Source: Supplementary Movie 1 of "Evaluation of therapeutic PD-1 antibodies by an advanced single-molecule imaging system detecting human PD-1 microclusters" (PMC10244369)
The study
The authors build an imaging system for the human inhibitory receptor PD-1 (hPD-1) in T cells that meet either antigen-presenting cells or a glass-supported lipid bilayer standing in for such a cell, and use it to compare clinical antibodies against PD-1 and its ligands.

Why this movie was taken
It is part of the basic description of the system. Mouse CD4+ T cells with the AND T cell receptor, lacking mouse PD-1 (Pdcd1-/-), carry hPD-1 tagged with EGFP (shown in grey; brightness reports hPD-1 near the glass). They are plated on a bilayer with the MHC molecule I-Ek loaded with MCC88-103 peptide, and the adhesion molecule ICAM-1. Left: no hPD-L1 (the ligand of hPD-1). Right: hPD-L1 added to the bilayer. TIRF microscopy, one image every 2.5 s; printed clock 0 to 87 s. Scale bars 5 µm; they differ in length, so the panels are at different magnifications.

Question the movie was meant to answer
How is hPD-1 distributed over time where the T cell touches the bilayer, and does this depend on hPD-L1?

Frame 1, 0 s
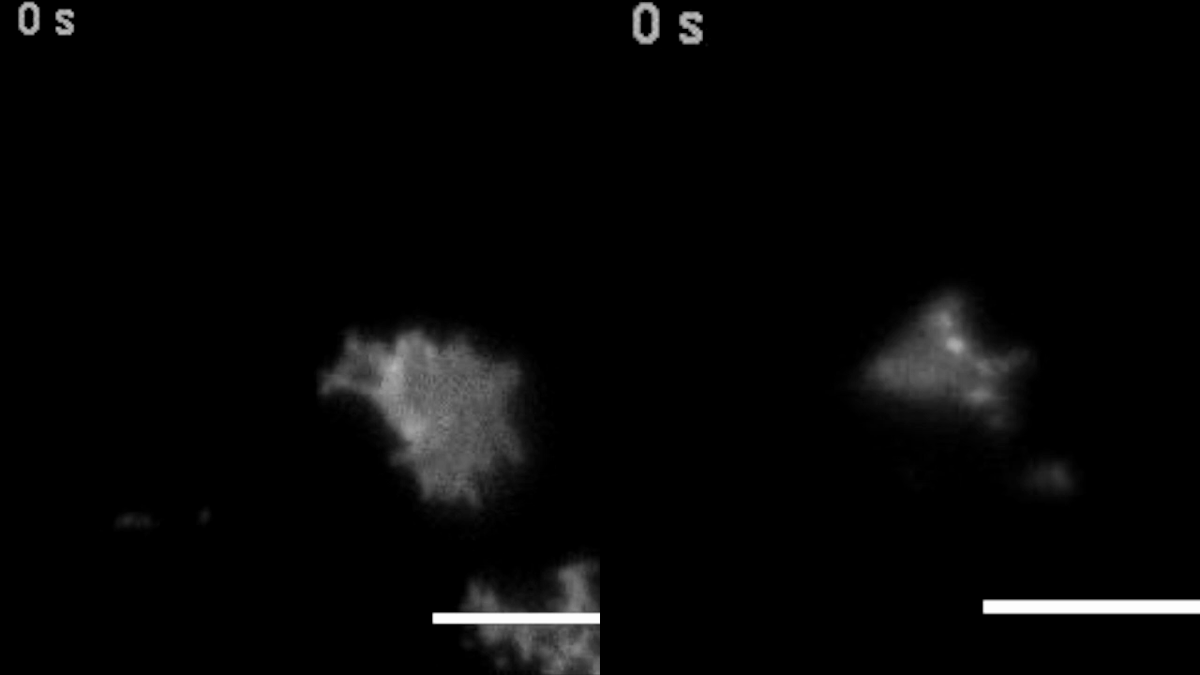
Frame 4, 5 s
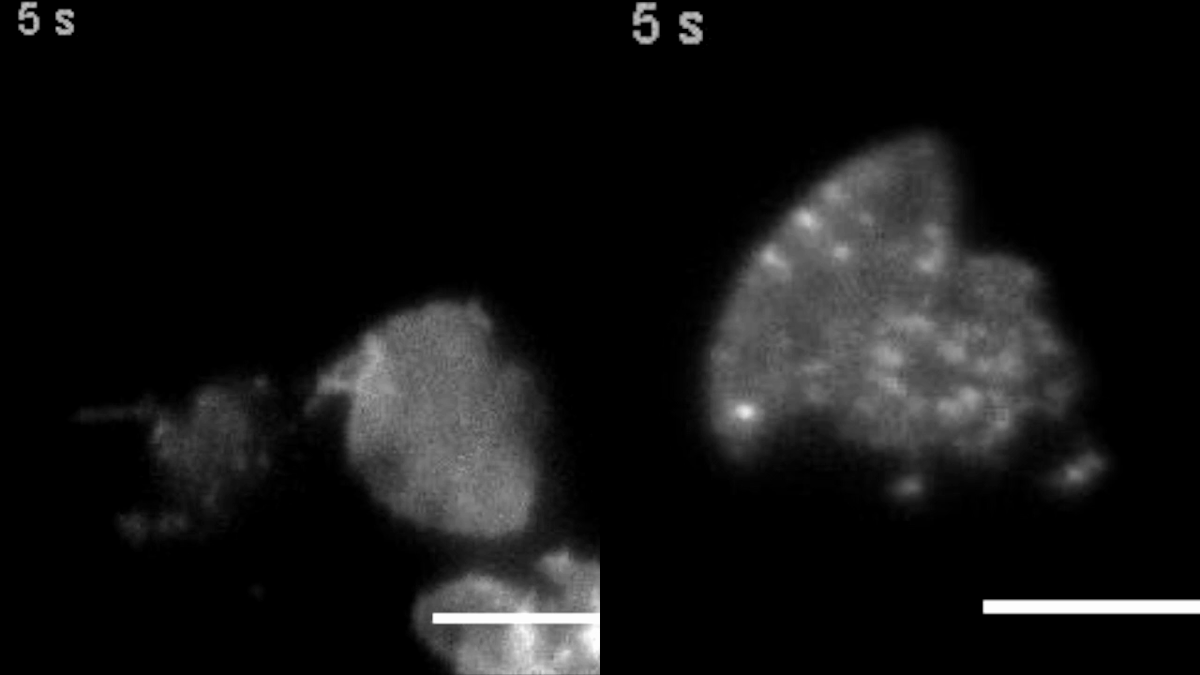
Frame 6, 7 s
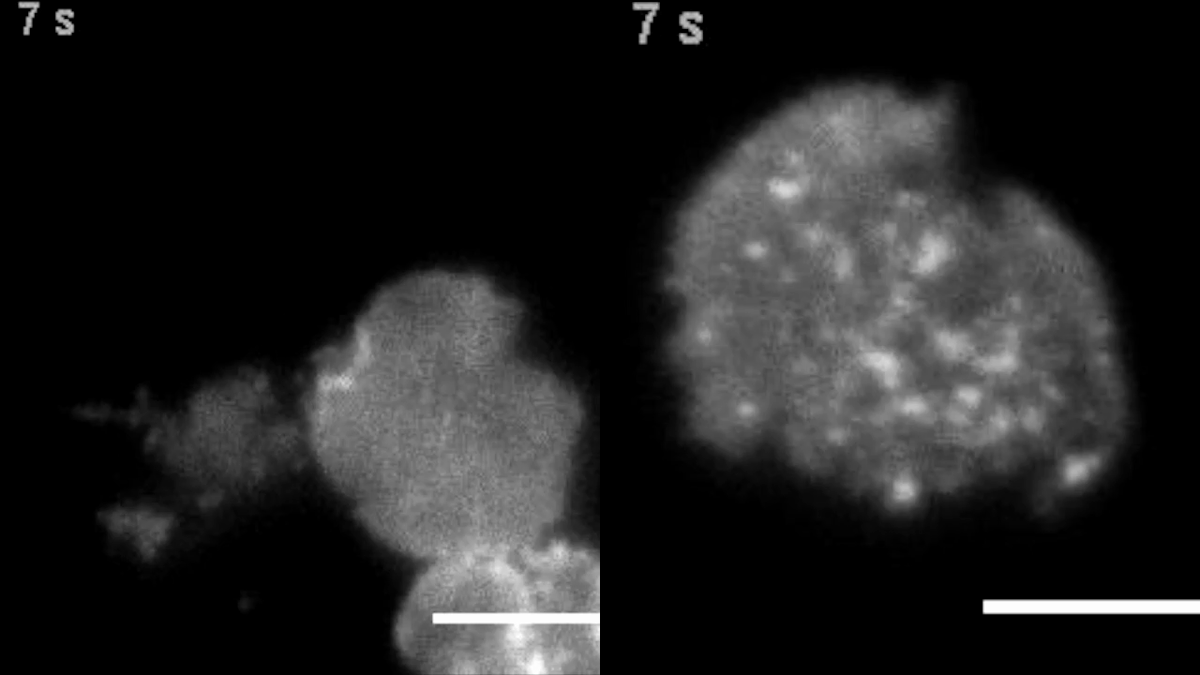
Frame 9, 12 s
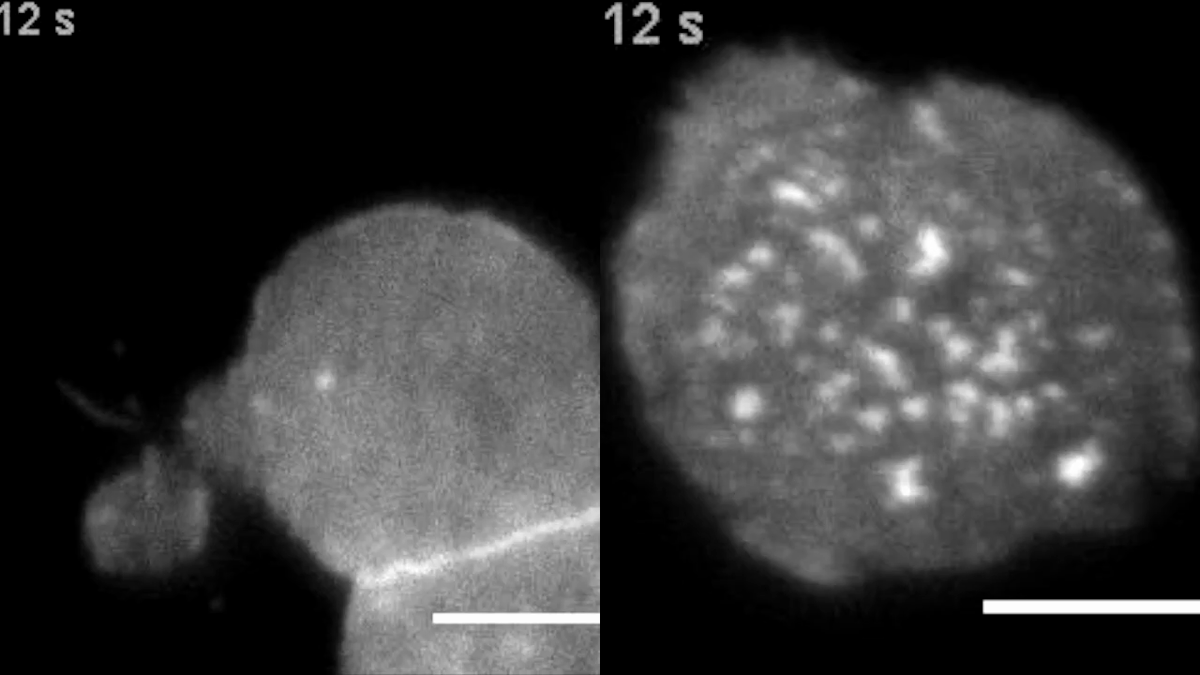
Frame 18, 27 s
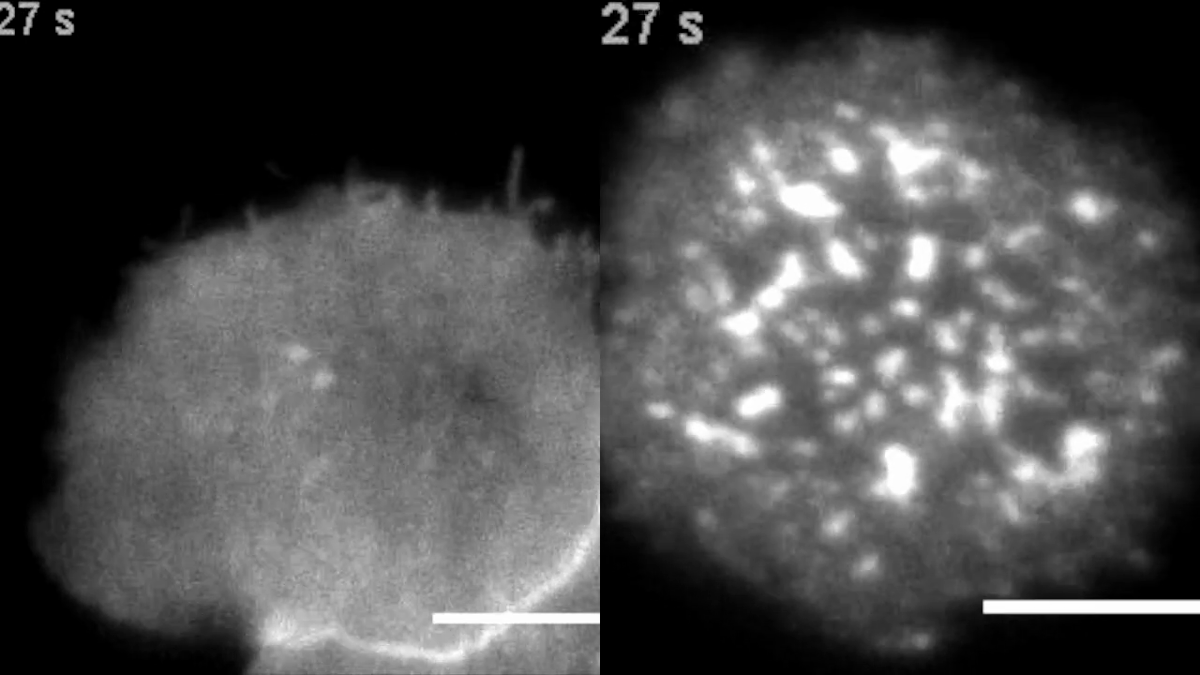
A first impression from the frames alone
First-touch sites seed some of the largest and longest-lived hPD-1 clusters. Seen: a small foothold is present outside the main contact at frame 1. By frames 4-6 two outlying spots and one bright spot at a corner of the spreading lobe are visible. Bright clusters remain at nearly these three places through frames 9, 10, 15, 18 and 20, two of them among the largest in the contact, with only slight inward shifts. Most other early edge puncta fade within seconds. Inference: the first points of close contact, possibly microvillus tips carrying TCR and adhesion molecules, could act as anchored nucleation sites, so cluster fate may depend on how a site first touched. Simple extra time for ligand capture is an alternative, but other early puncta had similar time and faded.

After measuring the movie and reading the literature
Two isolated first-touch spots become large PD-1 clusters
In the one T cell filmed on a surface carrying PD-L1, two small spots that touched apart from the main contact became the two brightest PD-1 clusters about 12 to 15 seconds after landing, but they did not last longest, and whether the isolated touch itself made them bright could not be tested.

Whether an isolated first touch causes a larger PD-1 cluster cannot be tested here: there is one hPD-L1 cell, no other movie, and neither TCR nor membrane distance is shown.

What is seen is narrower. Two footholds lie outside the main contact as the cell lands: A at 0 s, and a fainter B at 2.5-5 s, which is separate at only one threshold. Both are overrun by the spreading cell, stay within 0.5 µm of their 5 s positions to 20 s, and become the two brightest of 73 and 80 clusters at 12.5 and 15 s, at every measuring radius. Clipping is slight then, but makes later ranks unreliable.

Much of the original statement fails. The third site, C, appears inside the spreading lobe and dims by more than half before recovering. Survival of A, B and C ranks only 7, 18 and 11 of 45 early spots, and 12 of 22 other edge spots last at least 20 s, with approximate tracking.

Why might A and B be bright? Across the other clusters, brightness rises with contact age (rho 0.48-0.64, under 12 ways of measuring age). Age is not the whole answer: A and B are 2.4-8.3 times age-matched medians at 12.5-15 s. But their fold growth after 5 s is ordinary (10 and 5 of 34), which fits a bright start rather than special later growth, and a site beside the notch between two lobes, not a foothold, ranks third. Open space around them could help, though it predicts little elsewhere. I favour early contact plus ordinary variation. Two sites chosen after the outcome cannot exclude it.

hPD-L1 dependence of lasting clusters is the paper's own result. One dim foothold of the left-hand cell leaves no lasting spot, but before 20 s its contrast was as high as at A and B, so it is weak support. In 2D12 cells, hPD-1 clusters form without peptide, so a TCR seed is not required there. Microvilli are inferred.

The source paper says clusters form at nascent contacts and shows this cell in Fig. 1a, without analysing footholds. Figs 2 and 5 and Supplementary Figs 1 and 4 give single times only. The nearest opened paper, PMC10036606, shows microvillar contacts persisting and gathering CD58; remote contacts that fuse with the main one are in PMC5821895. What is left is a two-site suggestion, to be counted over many landing cells.

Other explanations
1. Anchored nucleation at isolated tips, about 0.2. For: A and B hardly move and exceed age-matched medians. Against: survival ranks 7 and 18 of 45; fold gain 10 and 5 of 34; track 11, not a foothold, reaches 104k at 15 s (A 135k, B 127k). Untested: tight contact, TCR or adhesion molecules at the tips.
2. Less competition for receptor and ligand, about 0.15. For: A and B have the 1st and 3rd largest territories of 73 at 12.5 s; spacing weakly predicts brightness once age is allowed for (partial rank r 0.14-0.25, A, B and C included). Against: without A, B and C, raw correlations with territory are about zero at 10 s and negative later (-0.17 to -0.41).
3. Folded membrane or display effect as the cause, about 0.05. For: later intensities are clipped. Against: A and B lead at 7.5-10 s with no clipped pixels (ranks 1-3). Membrane amount was not measured.
TCR as a required seed is a version of rival 1. Supplementary Fig. 1f shows hPD-1 clusters with hPD-L1 and no peptide, in 2D12 hybridoma cells, so it is not required there; in this cell it is unlabelled.

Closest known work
Nearest: PMC10036606 (opened passages): microvillar close contacts persist through later stages and then move inward; peak CD58 accumulation correlates with contact track length (r 0.75). Same: early small contacts persist and gather bound molecules. Differs: Jurkat-type cells, CD2/CD58, glycocalyx bilayer, no PD-1.
PMC8121797 (opened passages): same laboratory, mouse PD-1 with PD-L1 or PD-L2; clusters at nascent contact regions, then inward. No analysis by kind of contact in passages read.
PMC10244369 (source, opened): states clusters at nascent contacts; no link to kind of touch.
PMC5821895 (opened passages): small remote contacts form during spreading and fuse with the main one, assigned to microvillus tips; TCR and CD45, anti-CD3 glass, no PD-1.
PMC8222282 (opened passages): CD45 pre-excluded at microvillus tips; cites signalling from isolated first contacts.
PMC10546894 (review, opened passages): PD-1 pre-clusters apart from TCR in resting cells.
Left as new: only a 2-site, 1-cell suggestion that hPD-1 clusters from isolated touches outgrow others of equal age.

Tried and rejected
C as a foothold: rejected. 'Longest-lived' and 'most edge puncta fade': rejected. Contact age alone as a full explanation: rejected for A and B, holding over 12 definitions of age. Circular age definition as the source of the age correlation: rejected with the surrounding-ring age. Exceptional fold growth: not found. Open space as a general cause: weak. Clipping as the source of the early ranks: rejected up to 10 s, slight at 12.5 s. Left foothold as a clean negative: only at 27.5 s; before that contrast was as high as at A and B.

